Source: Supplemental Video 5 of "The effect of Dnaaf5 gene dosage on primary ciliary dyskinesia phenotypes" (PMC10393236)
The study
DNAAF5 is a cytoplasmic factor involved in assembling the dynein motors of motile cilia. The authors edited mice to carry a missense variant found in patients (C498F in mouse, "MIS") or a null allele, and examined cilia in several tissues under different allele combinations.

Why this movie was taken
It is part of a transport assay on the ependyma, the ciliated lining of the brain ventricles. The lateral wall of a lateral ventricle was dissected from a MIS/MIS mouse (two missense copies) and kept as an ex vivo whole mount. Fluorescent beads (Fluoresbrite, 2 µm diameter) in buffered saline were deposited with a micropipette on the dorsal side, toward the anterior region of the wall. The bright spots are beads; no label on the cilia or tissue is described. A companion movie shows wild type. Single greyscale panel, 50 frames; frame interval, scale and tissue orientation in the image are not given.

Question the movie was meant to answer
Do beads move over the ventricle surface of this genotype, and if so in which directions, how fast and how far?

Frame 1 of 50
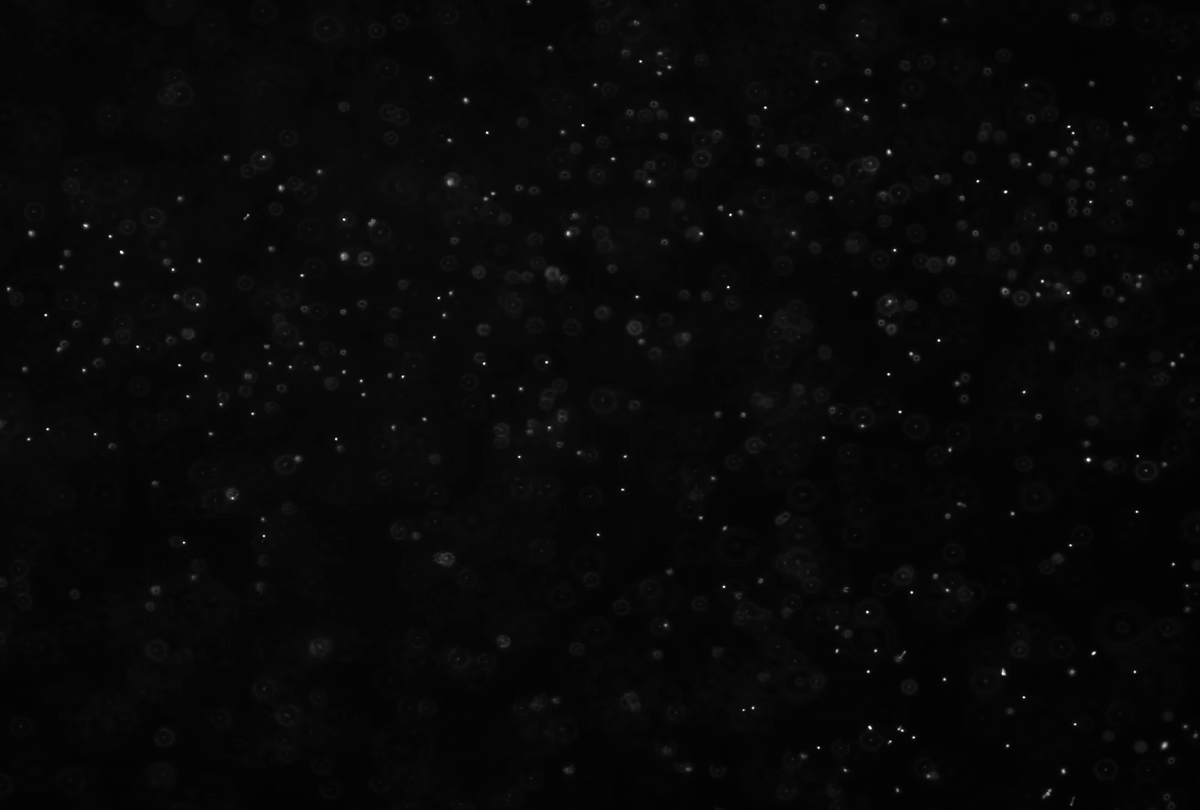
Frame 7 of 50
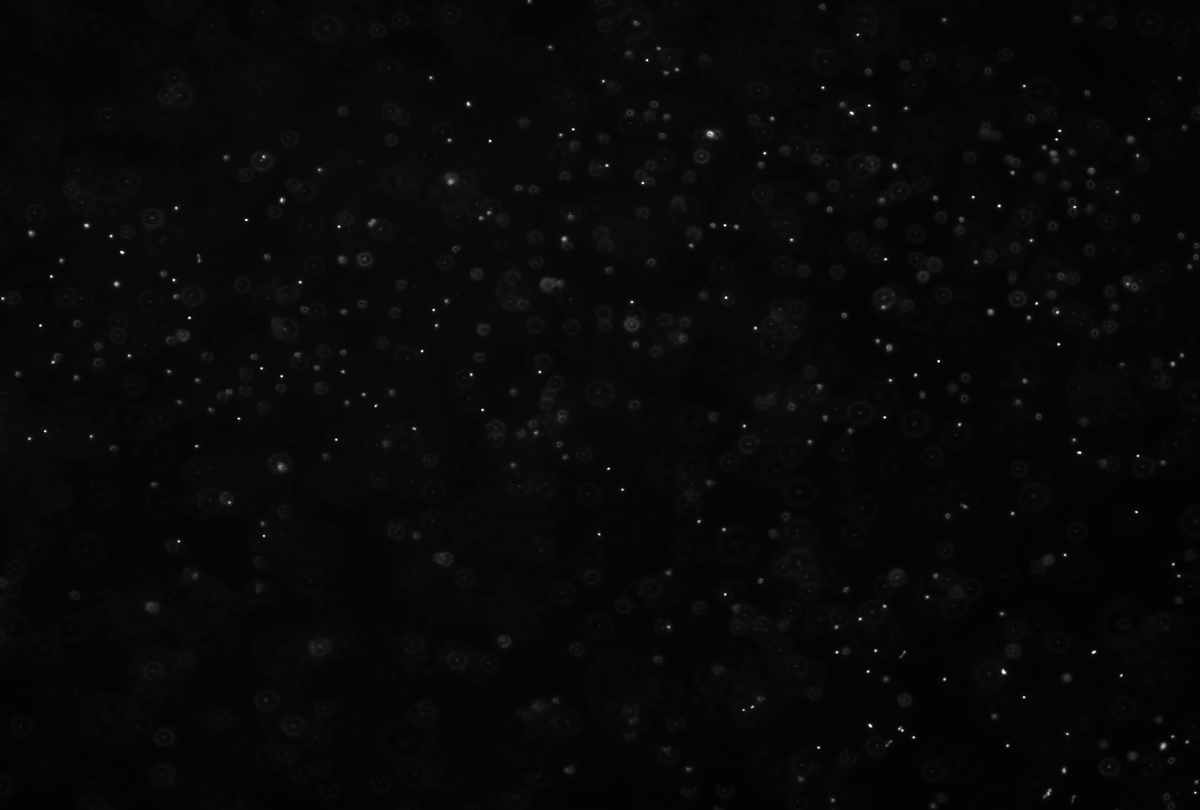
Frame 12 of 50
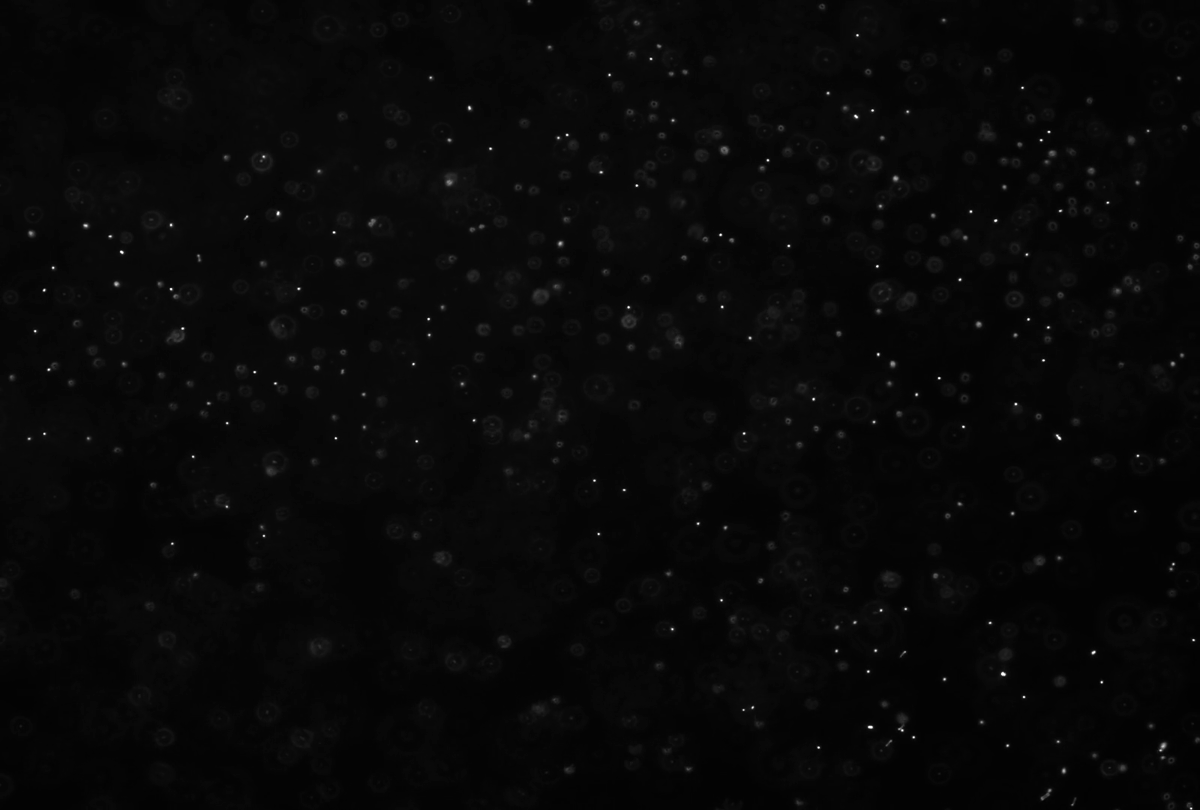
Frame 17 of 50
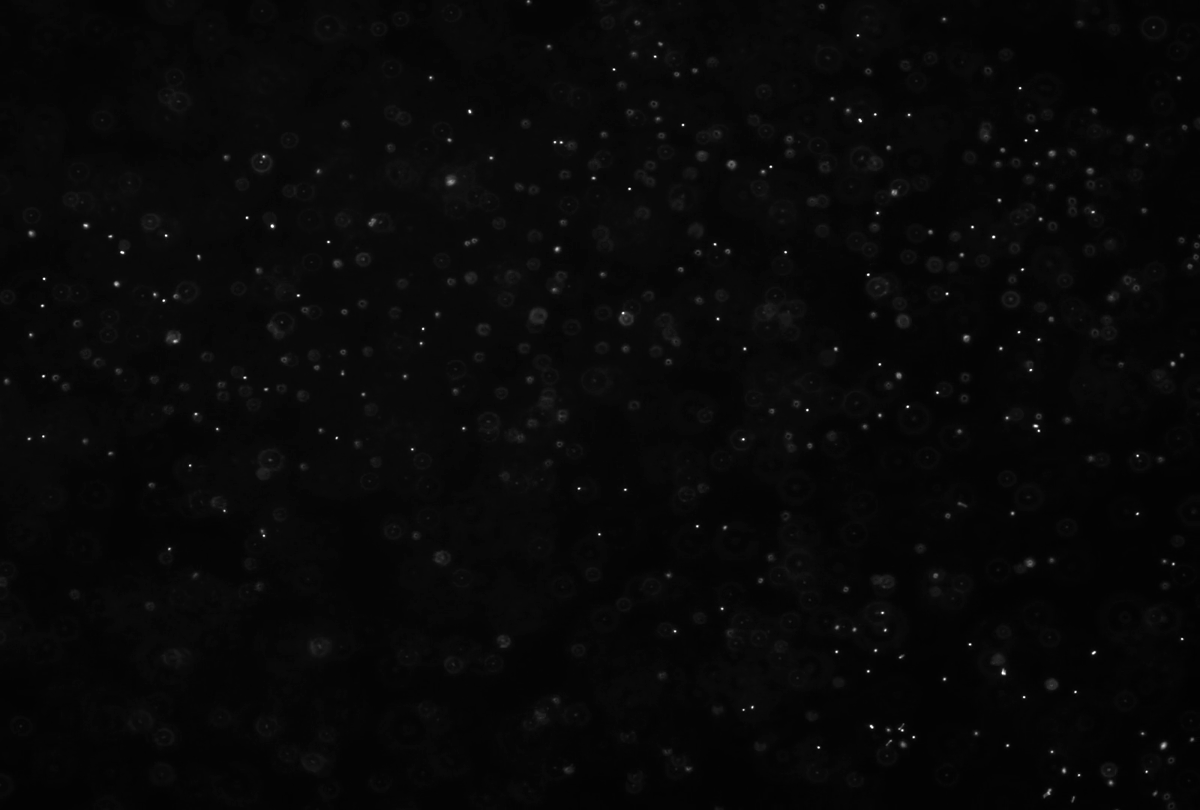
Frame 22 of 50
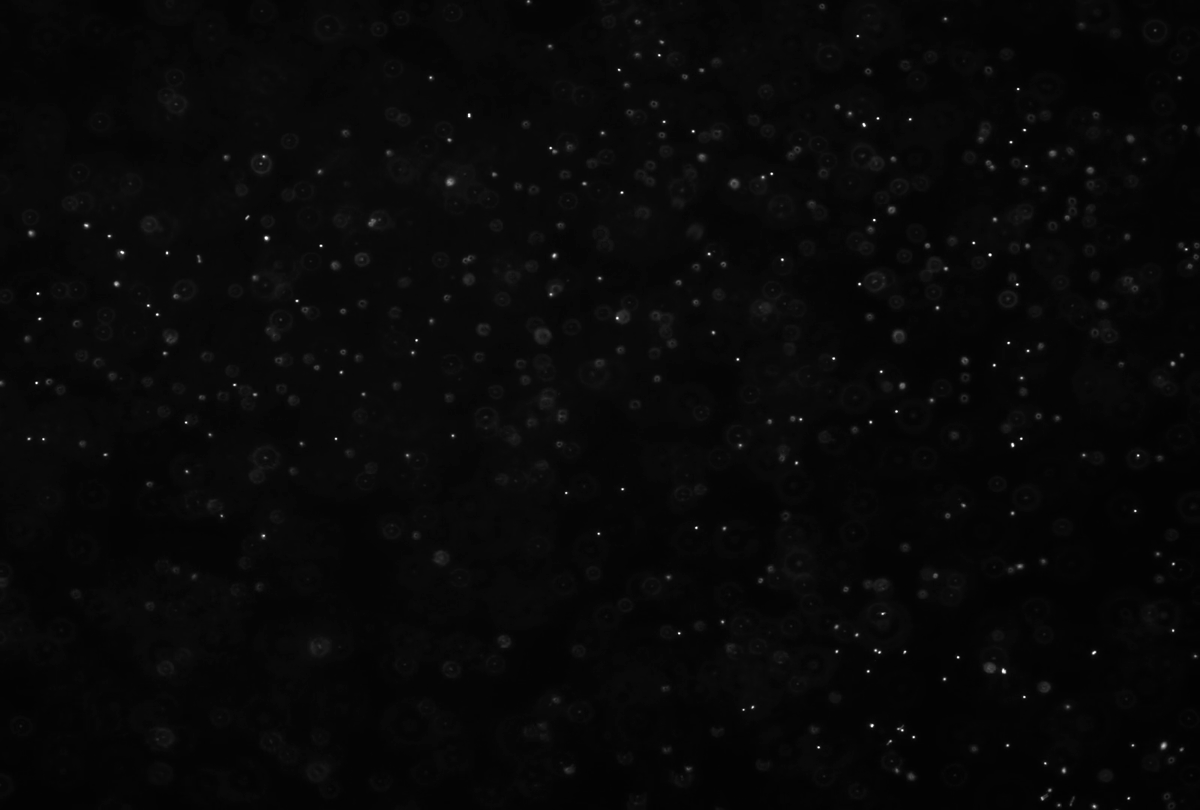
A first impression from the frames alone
Large defocused beads called stationary actually creep, and at least one goes partly against the main stream. Seen: the ring that the notes called stationary shifts in small, even steps through the whole movie. Its course has a component opposite to that of the sharp beads passing it. A second large ring shares its sideways drift and barely has the stream's forward component. A stacked pair of blurred beads in the same close-up holds position, so stage drift is not the cause. Inference: fluid at another depth is moving slowly and partly backward, like a return layer. This would change the reading of 'still' defocused beads. It also bears on the main ambiguity, because a closed recirculation can be driven either by cilia at the wall or by bath convection.

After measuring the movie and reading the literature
Blurred beads drift against the main bead stream
In one mutant brain-ventricle movie, 23 of 31 tracks of the most strongly blurred moving beads in the mid-field band go against the sharp beads' stream, which points to a second fluid layer flowing backward at another depth.

Depth order and cause could not be tested: there is no focus calibration, arrested-cilia control or tissue-free bath. What follows separates what is seen from what is inferred.

Seen. In one mutant movie, sharp beads in the mid-field band run down and to the left. The large blurred ring noted by the first reader creeps left but upward, 59 px in 48 frames, by two trackers. Stage and focus are steady: 135 stuck tracks barely move, and although they were chosen for stillness, real drift would have left none. The ring is not alone. Among moving tracks with the largest rings (radius 14-20 px), 23 of 31 go up, 3 down and 5 neither; some may be the same bead twice. Median velocity is forward for small rings, near zero at 8-10 px and backward beyond. Nearby sharp and blurred beads are opposed in 39% of pairs, against 3% for sharp pairs. Both halves of the movie agree, and shuffled frames give no moving tracks.

Against. Rings of 9-12 px at the downstream end still go forward, the lower field has no clean reversal, whole-field statistics are weaker, and about 8 of 21 stabilised counterflow averages are contaminated. The claim covers this band only.

Inferred. I read this as two opposed layers at different depths, about 0.85. Blurred returning tracks grow at the downstream end and shrink upstream (rho 0.74; 0.65 over all frames), and forward beads show the same signs in the same places. This favours one overturning roll, about 0.7, over layers following a curved tissue. No bead was followed round a turn. That the return layer lies farther from tissue rests on ring appearance, to which three still beads are exceptions.

Untested. Residual cilia, convection, evaporation or leftover pipetting flow could drive it. The wild-type movie shows no comparable reversal (8% v 5%), but it is one unmatched field, so I make no genotype claim.

The paper does not report it. Figure 3D-E and the Supplementary Methods treat transport as planar, with zero voxel depth; text searches found nothing on depth or recirculation. The nearest paper opened is on cilia-driven vertical vortices at corals. What remains new is modest: a planar ependymal bead assay that contains opposed layers, which pooled tracking might mix or filter out. Some blurred beads are truly stuck; others that look still are slowly returning.

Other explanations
1. Stage or focus drift: rejected; static beads are fixed in x, y and radius. <0.01.
2. Overlapping rings or tracking noise: rejected for the named ring (two trackers, crops) and unlikely for the population (shuffle null 0 movers). Some individual tracks are contaminated. <0.03.
3. In-plane swirl with large and small beads in different places: unlikely; opposed pairs lie within 60 px, and r>=12 tracks go up in all four y bins. About 0.07.
4. Layers following a curved tissue surface rather than turning over: stuck-ring radius does vary over the field, so the surface is probably not flat. But opposite-moving layers should then show opposite radius changes at the same place, whereas they show the same sign. This argument assumes both lie on one side of focus. About 0.2 as the source of the radius change; it does not explain the reversal.
5. Thermal or evaporative convection driving the same flow: not excluded. About 0.25.
6. Cilia-driven return flow: favoured from prior knowledge (the paper reports residual MIS/MIS motility); not demonstrated. About 0.6.

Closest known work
Nearest: PMC7200650 (opened): coral cilia drive vertical vortices 200-500 um across, absent when cilia are arrested. Same: possible roll with up and down limbs. Differs: side view, coral, cilia-arrest control. Left as new: opposed bead layers in one planar mouse ependymal explant assay, with cause unknown.
PMC5510810 (opened): airway cilia model with velocity falling to zero under stagnant fluid; no return layer in the quoted solution.
PMC5510807 (opened): experimental companion; no recirculation, backflow or return-flow passage found.
PMC12779159 (opened): 3D simulation; metachronal phase can reverse transport and raise vertical mixing.
PMC11870595 (opened, passages): ventricular wall flow and polarity; no return layer in the passages.
PMC10442439 (opened, passages): beads 10-200 um above the culture plate near ependymal explants; no reversal in the passages.
PMC7790191 (opened): ependymal culture; its recirculation is the pump circuit.

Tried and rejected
The first NCC scale detector was swamped by noise. The first radial-symmetry run stopped at frame 41; checks use it. All 50 frames were rerun and the main result held, with rho for radius change falling from 0.74 to 0.65. 21 duplicate centre-spot tracks were removed in a check, not in a check. Whole-field inclusion weakened the radius trend to rho -0.30, and the lower field (y>=560) shows no clean reversal: r 9-12 mostly down, r 12-20 split 15 up, 9 down. Scale is uncertain: at 0.714 um/px and 10 fps the ring moves about 8.7 um/s and sharp beads about 11 um/s, well below the published 36 um/s mean; rescaling or track selection not resolved. Ring radii from the two trackers differ (12 to 10 v 10 to 7.3 px), though both shrink.

